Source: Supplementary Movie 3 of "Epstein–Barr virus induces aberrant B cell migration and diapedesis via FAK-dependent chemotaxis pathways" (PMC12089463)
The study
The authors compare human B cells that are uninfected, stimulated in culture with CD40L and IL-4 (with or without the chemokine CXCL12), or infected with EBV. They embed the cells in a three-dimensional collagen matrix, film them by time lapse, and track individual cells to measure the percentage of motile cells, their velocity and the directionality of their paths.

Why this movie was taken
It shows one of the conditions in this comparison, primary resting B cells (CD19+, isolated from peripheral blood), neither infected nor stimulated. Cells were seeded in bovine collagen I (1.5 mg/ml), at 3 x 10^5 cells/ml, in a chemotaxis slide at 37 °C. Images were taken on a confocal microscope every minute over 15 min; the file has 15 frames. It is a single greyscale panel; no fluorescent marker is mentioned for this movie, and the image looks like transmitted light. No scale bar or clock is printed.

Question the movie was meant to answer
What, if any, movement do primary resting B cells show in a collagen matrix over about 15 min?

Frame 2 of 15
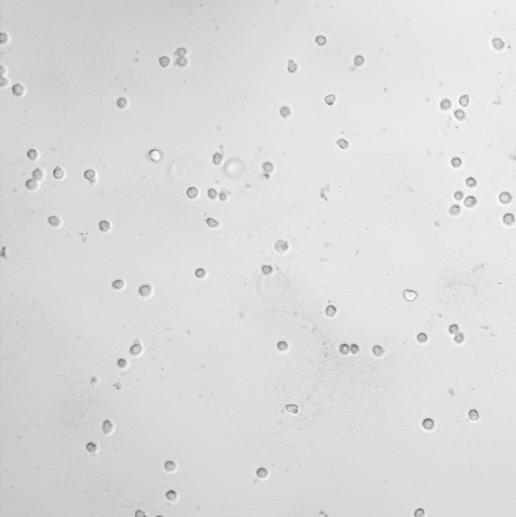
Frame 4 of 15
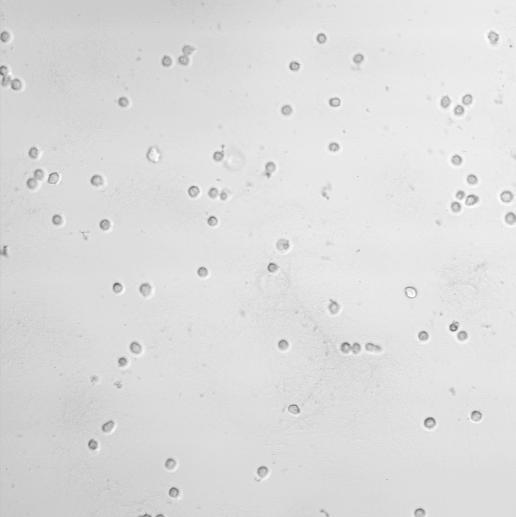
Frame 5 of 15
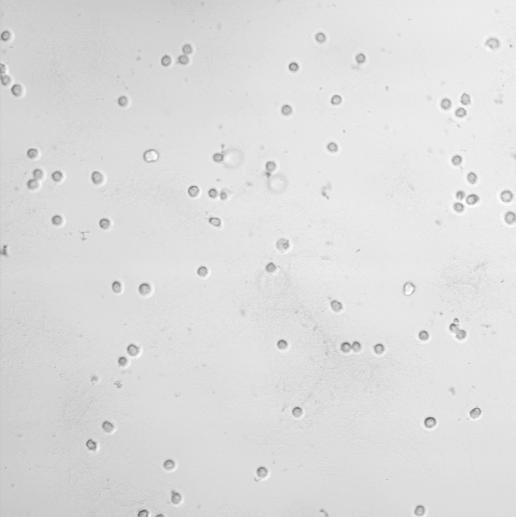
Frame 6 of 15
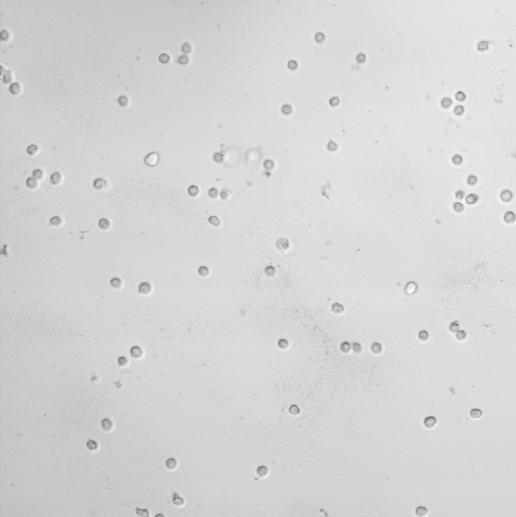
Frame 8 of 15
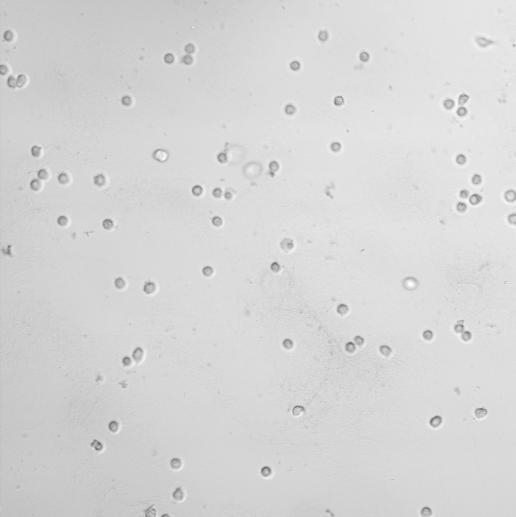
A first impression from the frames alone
Knobs and tails mark the place a cell returns to, as if the cell were elastically tethered. Seen: the left-hand cell leaves a knob at frame 7 and is back, round, at frame 8; it tapers and recovers again around frames 11-12. The bottom cell and the cell beside the lower-right pair also return toward a part left behind. Established: leukocytes must release the rear to make net progress. Inference: resting cells may form a front readily but fail at rear release or at moving the nucleus, so that limited motility reflects failed completion as well as failed initiation. A switch of front would look the same.

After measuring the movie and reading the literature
Resting B cells lunge, then return home
In one movie, four of about 55 tracked resting human B cells lunged about a cell width through a collagen gel while a small tail reached back to where they started, and then returned to that spot within one to three minutes; what pulls or drives them back was not tested.

The causal reading could not be tested, and the one test available went against it. In frames at least 6 px from home, cells with a visible knob were back within one frame in 7 of 11 cases and cells without one in 6 of 12. The first reader named equal return as a refutation; with so few frames it weakens the tether idea without settling it.

The observation itself is there. Most resting B cells stay round and still, with a median net displacement of about a tenth of a cell width. Four of about 55 tracked cells lunge by about one cell width with a knob or tail behind them: the left-hand cell, the cell beside the lower-right doublet, the bottom cell, and one at upper right. Together they make 8 such excursions, and all 8 end within 3 px of home. They were chosen for this behaviour. Over all labelled knob frames (14, in 6 cells), the tip lies at home in 12, the next step goes toward it in 9, and return by the next frame occurs in 7. In four frames the body went farther out first, and two knobbed cells did not come back in the next frame. Labels were made by eye, unblinded, and 11 late-listed events were left out.

Two of the four cells leave in different directions and return to the same spot; the other two leave the same way each time. The first favours a fixed holding point, the second allows a pocket or channel in the collagen.

Comparison with other movies is mixed. Resting cells reverse after large steps more than EBV-infected cells (turning cosine -0.47 against 0.09, uncorrected p=0.002); differences from the other conditions are weaker. Plain return is just as frequent with defactinib (41%) and CD40L/IL-4/CXCL12 (43% of 7) as here (40%), but rare in CD40L/IL-4 and EBV. So return is not a signature of resting cells.

Seen: shape, position and return. Untested: adhesion, elasticity, myosin, nucleus, and whether the knob becomes a new front in the 60 s between frames.

The paper calls these cells nearly immobile, reports about 4% motile, and shows a round resting cell; it does not describe the excursions. Its Fig. 1a track panels for resting and CD40L/IL4 cells look identical. The nearest opened paper, on monocytes in collagen (PMC4848558), has resorbed protrusions and Rho-dependent tail retraction in cells that make progress. What remains new is a small description: knobbed lunges with return, in four cells of one movie.

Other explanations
1. Collagen pocket (about 25%): the cell sits in a cavity, squeezes partly out and draws back with no adhesion. For: one home, and repeated same-direction exits in 2 of 4 cells. Neither supported nor excluded further, because the matrix around the cells is not resolved.
2. Switch of front (about 20%): the knob becomes a new front and the cell crawls back. For: frames are 60 s apart, so order cannot be seen. Against: 8 of 8 excursions stop within 3 px of home, and the tip is already there.
3. Regression to the median (contributes, not exclusive): home comes from the same track, so excursions tend to look like returns. Turning cosine avoids home and is still -0.47 (16 cells), but position error alone also makes it negative; steps were limited to >=5 px for that reason.
4. Drift, focus or compression (<3%): single-cell shape changes with still neighbours.
5. Atypical or contaminating cells in the CD19+ preparation: not testable; only 4-6 of about 55 cells show it.

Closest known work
Nearest opened: PMC4848558 (keyword passages). Human monocytes in collagen make rapidly remodelled and resorbed protrusions, and Rho matters in dense matrix and for tail retraction. Same: primary human blood leukocytes, collagen I, transient protrusions, rear retraction. Differs: monocytes in chemoattractant make net progress; return to one spot is not described in the passages read. Left as new: only the description that a few resting B cells make knobbed lunges and come back to the same place.
Not opened, abstracts only: PMC3808352 (filamin-A loss, neutrophil uropod retraction defect); PMC12456409 (galectin-9, dendritic-cell rear contractility); PMC4643399 (pliable reticular collagen promotes adhesion retraction); PMC8595366 (weakly polarized HL60 cells can be reoriented, relevant to the front-switch rival).
Seven searches returned no report of this in resting B cells; classical closed-access lymphocyte-in-collagen work was not reachable.

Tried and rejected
Claim that a knob raises return probability: not supported (7/11 against 6/12; 0.29 against 0.44), dropped. Claim that return is absent in the other conditions: wrong for defactinib (41% of 29) and CXCL12 (43% of 7), narrowed. Automatic tail score missed the short knobs of the bottom cell and flagged debris beside still cells, so eye labels were used, unblinded. First multi-movie run timed out, redone. Excluded from the knob/round table: the blebbing cell pair near (456,337); a track near (470,198) that shifted about 11 px and stayed, probably an identity swap in a cluster but not verified; and all events numbered 47 or later in list order (11 of 58) except none re-added, of which most were not displayed in the montage. That last omission is a limit of the table. The printed total for round frames in a check includes no later events for the same reason.

